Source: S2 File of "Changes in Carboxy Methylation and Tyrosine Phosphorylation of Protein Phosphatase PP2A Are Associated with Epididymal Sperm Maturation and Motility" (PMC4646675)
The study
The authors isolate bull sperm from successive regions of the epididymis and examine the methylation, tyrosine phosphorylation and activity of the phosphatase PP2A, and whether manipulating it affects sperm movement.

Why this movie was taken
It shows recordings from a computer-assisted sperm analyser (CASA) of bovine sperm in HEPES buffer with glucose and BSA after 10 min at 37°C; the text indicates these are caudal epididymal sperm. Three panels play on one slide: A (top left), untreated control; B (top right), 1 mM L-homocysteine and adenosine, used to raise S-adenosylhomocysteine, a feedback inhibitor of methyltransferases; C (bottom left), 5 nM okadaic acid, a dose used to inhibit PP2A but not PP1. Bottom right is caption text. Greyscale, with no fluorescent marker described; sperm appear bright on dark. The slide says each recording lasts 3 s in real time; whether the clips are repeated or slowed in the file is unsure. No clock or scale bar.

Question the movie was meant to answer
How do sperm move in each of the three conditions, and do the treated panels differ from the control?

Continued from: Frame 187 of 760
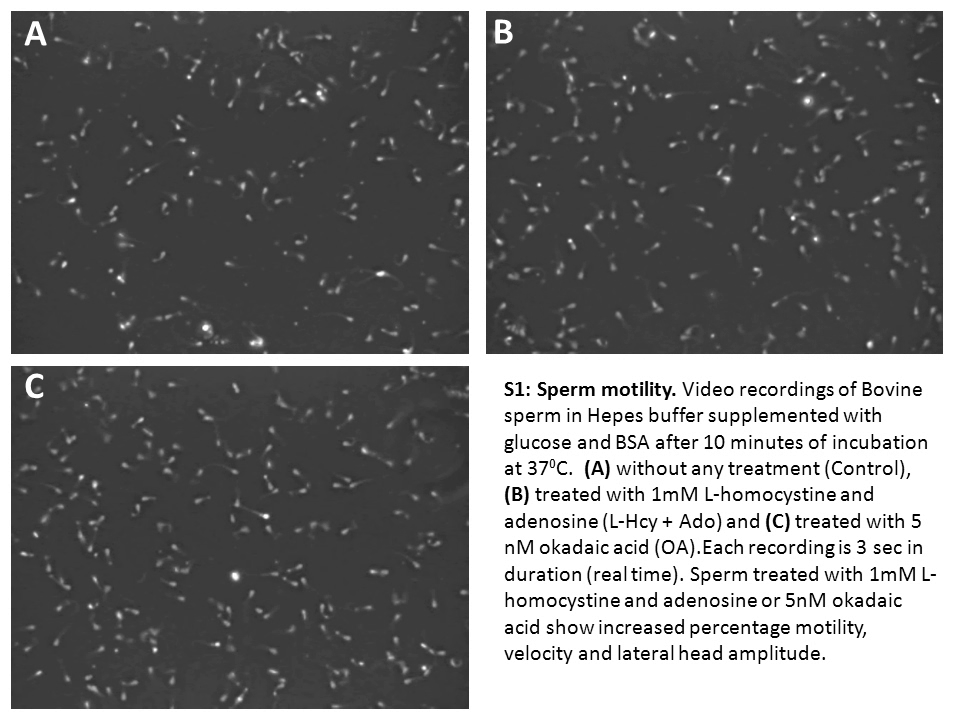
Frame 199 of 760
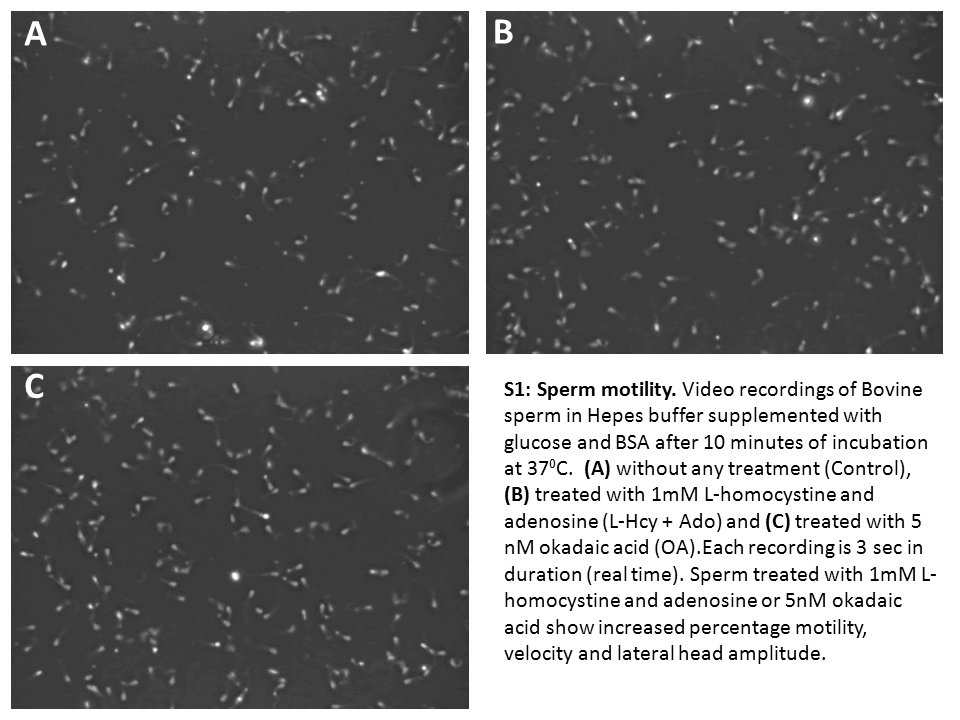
The homocysteine-adenosine-treated sperm (B) keep swimming, and the central contact I left as a test comes apart. Early in the interval the two swimmers leave the curled sperm and move away together, one behind the other, then draw apart gradually so that the heads make a loose row. The curled sperm stays behind. Its hold on them was weaker than flagellar thrust, so obstruction is the simpler explanation there; the swimmers' own contact lasted longer and may have involved weak attachment or shared flow.

Right of centre, swimmers crowd around the bright particle and then partly spread out. The upright sperm beside them keeps both its place and its straight tail despite this traffic, so its flagellum is probably inactive. The long-tailed sperm near the top and another bright head above the centre also barely move. The chain of neighbouring heads farther right changes shape but stays crowded, leaving local adhesion possible there.

Roughly six in ten treated sperm are moving, about as many as at the start of this clip, so their motility is steady over it. The remaining cells show that the treatment does not mobilise every sperm. A and C remain paused.

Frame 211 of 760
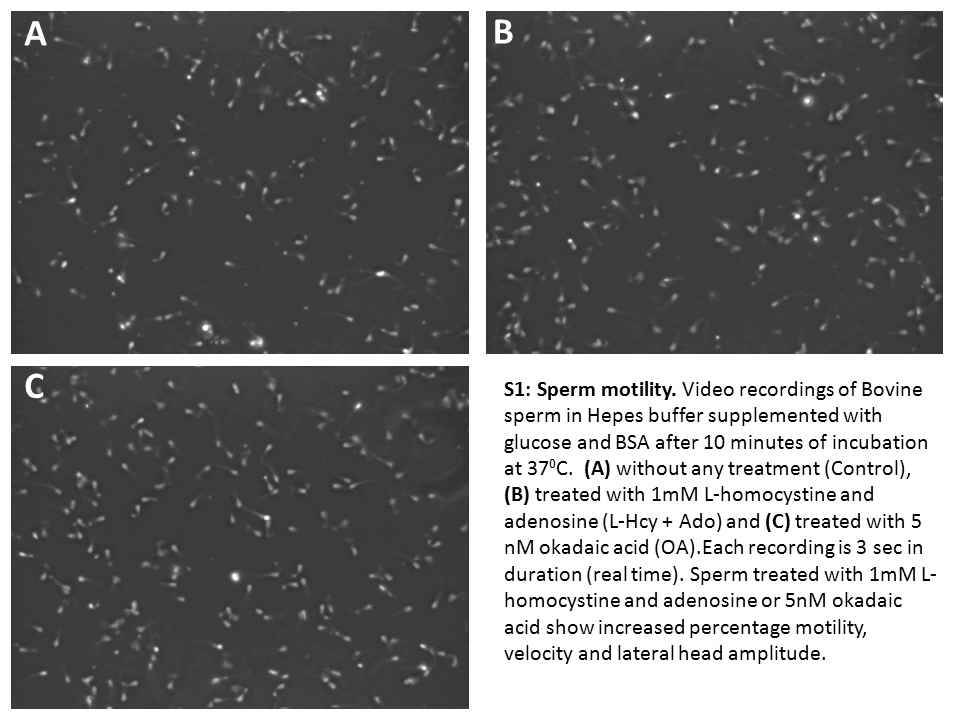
Okadaic acid-treated sperm (C) are now swimming, giving the first view of direct PP2A inhibition. From early in this interval well over half of the heads shift along short arcs or zigzags, while the large bright particle below centre stays fixed, so the cells are propelling themselves rather than drifting. Their pace looks similar to B's and faster than A's, and a long-tailed sperm at the upper right leaves its place by about two head lengths. Such widespread beating fits a released phosphatase brake, but many caudal sperm may have been motile without the drug.

Not every cell progresses. The bright-headed sperm near the centre keeps almost the same position and a straight tail, and the one beside the particle also stays put; their flagella are probably inactive, or the cells are held at the glass. Left of the particle, a blurred bright patch appears where a swimmer curls past a head that stays in place.

The homocysteine-adenosine sperm (B) stop abruptly early on, almost certainly because their clip ended after about 100 frames, the same length as the control clip. A remains paused.

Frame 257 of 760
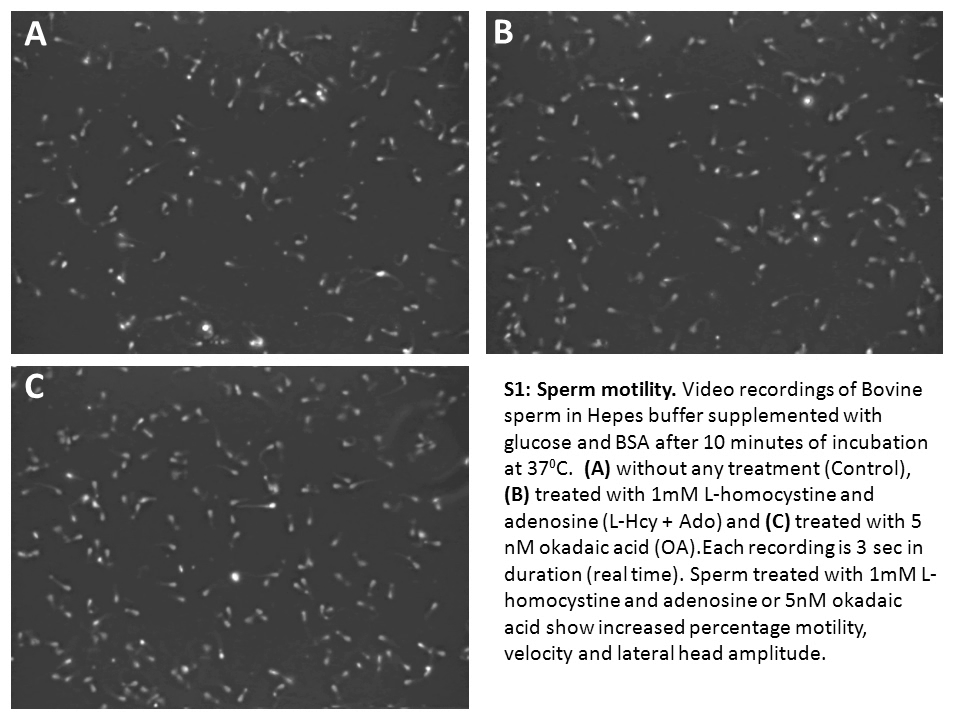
Okadaic acid-treated sperm (C) keep swimming, and with a longer interval their paths become clear. About six in ten are moving, and most movers circle: many close half a loop or more around a radius of about two head lengths, some turning one way and some the other. The control arcs were similar in radius but completed more slowly. As in A, this probably reflects an asymmetric beat without regular rolling. Others advance in zigzags with wide head swings.

One cell I called stalled turns out to move. The bright-headed sperm near the centre swings its head sideways by about one and a half head lengths midway through, then pushes it outward by about another as its tail straightens. The far end of the tail stays put beside another sperm's head. It is probably caught by the tail and still beating, though a neighbour could have pushed it.

The blurred patch left of the particle clears within a few frames as the swimmer leaves, but the other head stays, rocking between a broad, dim shape and a thin, bright one. A flat head turning edge-on would look like that. The sperm beside the particle and a close pair above and right of centre gain no ground. A and B remain paused.

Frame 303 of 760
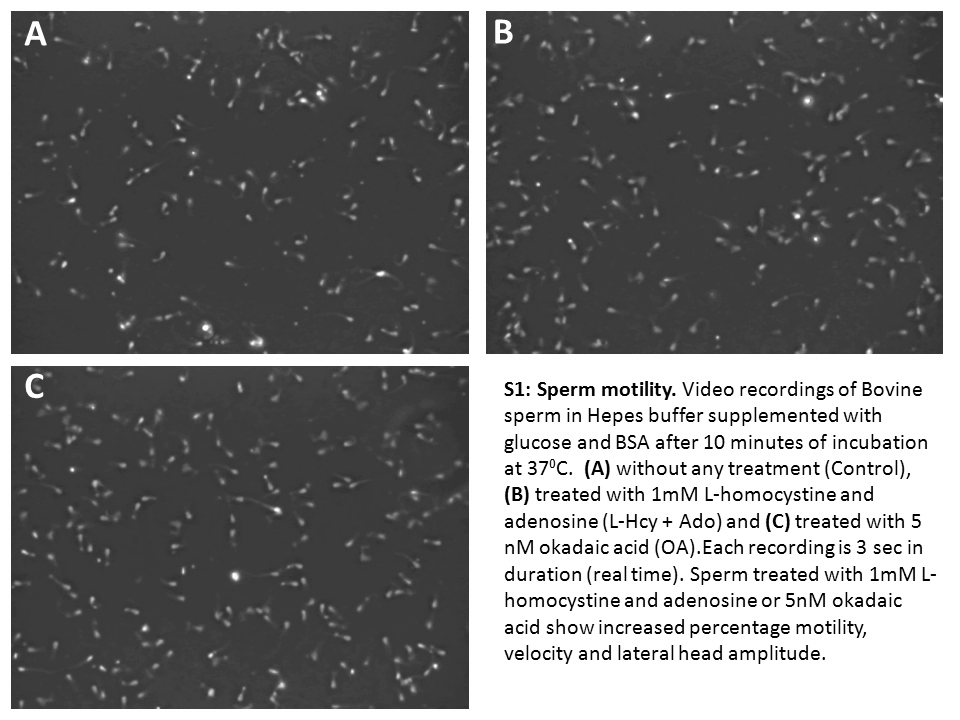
Okadaic acid-treated sperm (C) keep swimming much as before: about six in ten move, at a similar pace, and many trace loops or large arcs while others zigzag across the panel. Steady movement suggests these cells neither tire nor speed up over this short clip. Heads gather midway just beyond the sperm beside the particle, then disperse, as expected when circling paths cross near the glass without firm adhesion.

The bright-headed sperm near the centre remains caught. Its head sinks by about half a head length and edges outward by slightly more, while the far part of its tail stays near the same place beside another sperm, and by the end the tail bows into a gentle curve. A weak beat pulling against a held tail would explain this, but flow from passing neighbours could also be turning it.

The held head left of the particle settles into its thin, bright shape, probably edge-on. The sperm beside the particle, the close pair above and right of centre, and a bright head near the top also hold their places. PP2A inhibition thus leaves some cells without progress, perhaps because they are damaged or stuck. A and B remain paused.

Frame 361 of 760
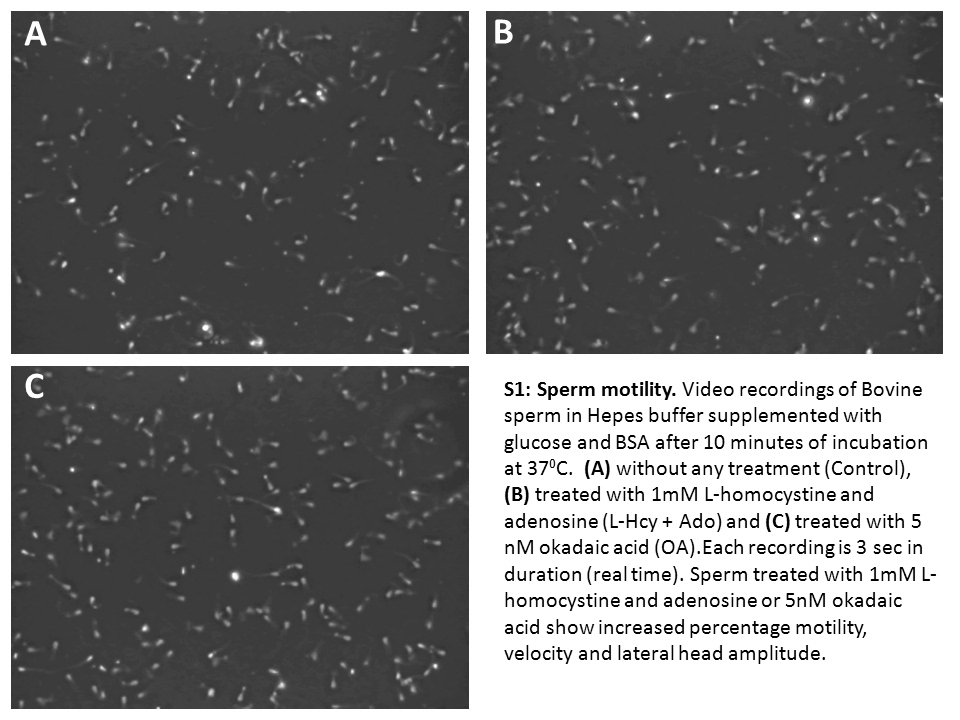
The okadaic acid-treated sperm (C) did not visibly move over this interval: every head and tail, including the free swimmers, holds exactly its last position. Flagella across a whole population would not stop at once, and even dead sperm would drift or jiggle slightly, so the clip has almost certainly ended. This is not exhaustion or a late drug effect. A and B also remain paused, so no cells are being followed now.

Each clip ran for about 100 frames at an even pace. If each covers the 3 s stated on the slide, they play at the same rate and can be compared directly. On that basis about a third of control sperm moved, against roughly six in ten in B and C, and the movers covered about three head lengths of path per second in A and five to six in B and C, with wider head swings. This agrees with the slide's claim and would fit a weakened phosphatase brake on the flagellum in both treatments. One field per condition cannot exclude a difference between samples, and the movie does not report PP2A activity.

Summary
Bull sperm swim when dynein motors bend the flagellum, using ATP. Kinases and phosphatases tune this beat, and in other work PP2A opposes motility in caudal sperm (PMC9737803). The clips played one after another, each for about 100 frames at an even pace.

Control sperm (A) moved from frame 1 to about frame 100. About a third travelled, mostly on smooth arcs two to three head lengths in radius; a few went straighter, one by about four head lengths in 46 frames. The rest stayed in place.

Homocysteine-adenosine sperm (B) swam from about frame 102 to 201. Roughly six in ten moved, on arcs, loops and zigzags. Swimmers met, overlapped and separated, while an upright cell and a stacked pair never left their places.

Okadaic acid sperm (C) swam from about frame 203 to 303. About six in ten moved and many closed loops; one cell pivoted around a held tail. From about frame 305 to the end of the file nothing moved, because all three clips had ended.

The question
Sperm swim in all three conditions, each population is mixed, and both treated panels differ from the control. If every clip covers 3 s, movers covered about three head lengths of path per second in A and five to six in B and C. The sideways swing of the head was roughly twice as wide in B and C. More motile cells, faster paths and wider swings agree with the slide's claim.

These are estimates from one field per condition, with frames too widely spaced to follow every beat, and crossing cells can be confused. They cannot rule out a difference between samples or rank B against C firmly. Nor do they show that PP2A is the cause. Homocysteine plus adenosine could act through other methyltransferases or adenosine signalling, and methylated PP2A has been described as the inactive form in caudal sperm (PMC9737803), so blocking methylation need not lower its activity.

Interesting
1. Most moving sperm circled, in either direction, in all three panels. Circles were of similar size but were completed faster in treated panels (typically about 3.4 s in A, 2.4 s in B and 1.8 s in C, if each clip is 3 s). In other work, bull sperm that do not roll swim in circles set by an asymmetric beat (PMC8387022). I am confident of the circling and less so of the cause. If it is right, the treatments speed the beat without removing its asymmetry. High-speed imaging of head rolling and flagellar shape would test this.

2. Cells that made no progress were not all alike. In B, one held its head still while its tail swung (frames 163–175) and another kept a rigid, straight tail (frames 175–199); in C, one was apparently caught by its tail (frames 211–303). Some counted as immotile may therefore be stuck but beating. Viability dye and a non-stick chamber would separate these.

3. Several bright flashes were overlapping heads: a swimmer crossed a stationary sperm (frames 115–141), and two swimmers met near frame 151 and then travelled side by side. Most contacts broke, but that pair, and a second pair (frames 187–199), stayed together for a while. Weak adhesion or shared flow could explain this. Faster imaging at several cell densities would test it.

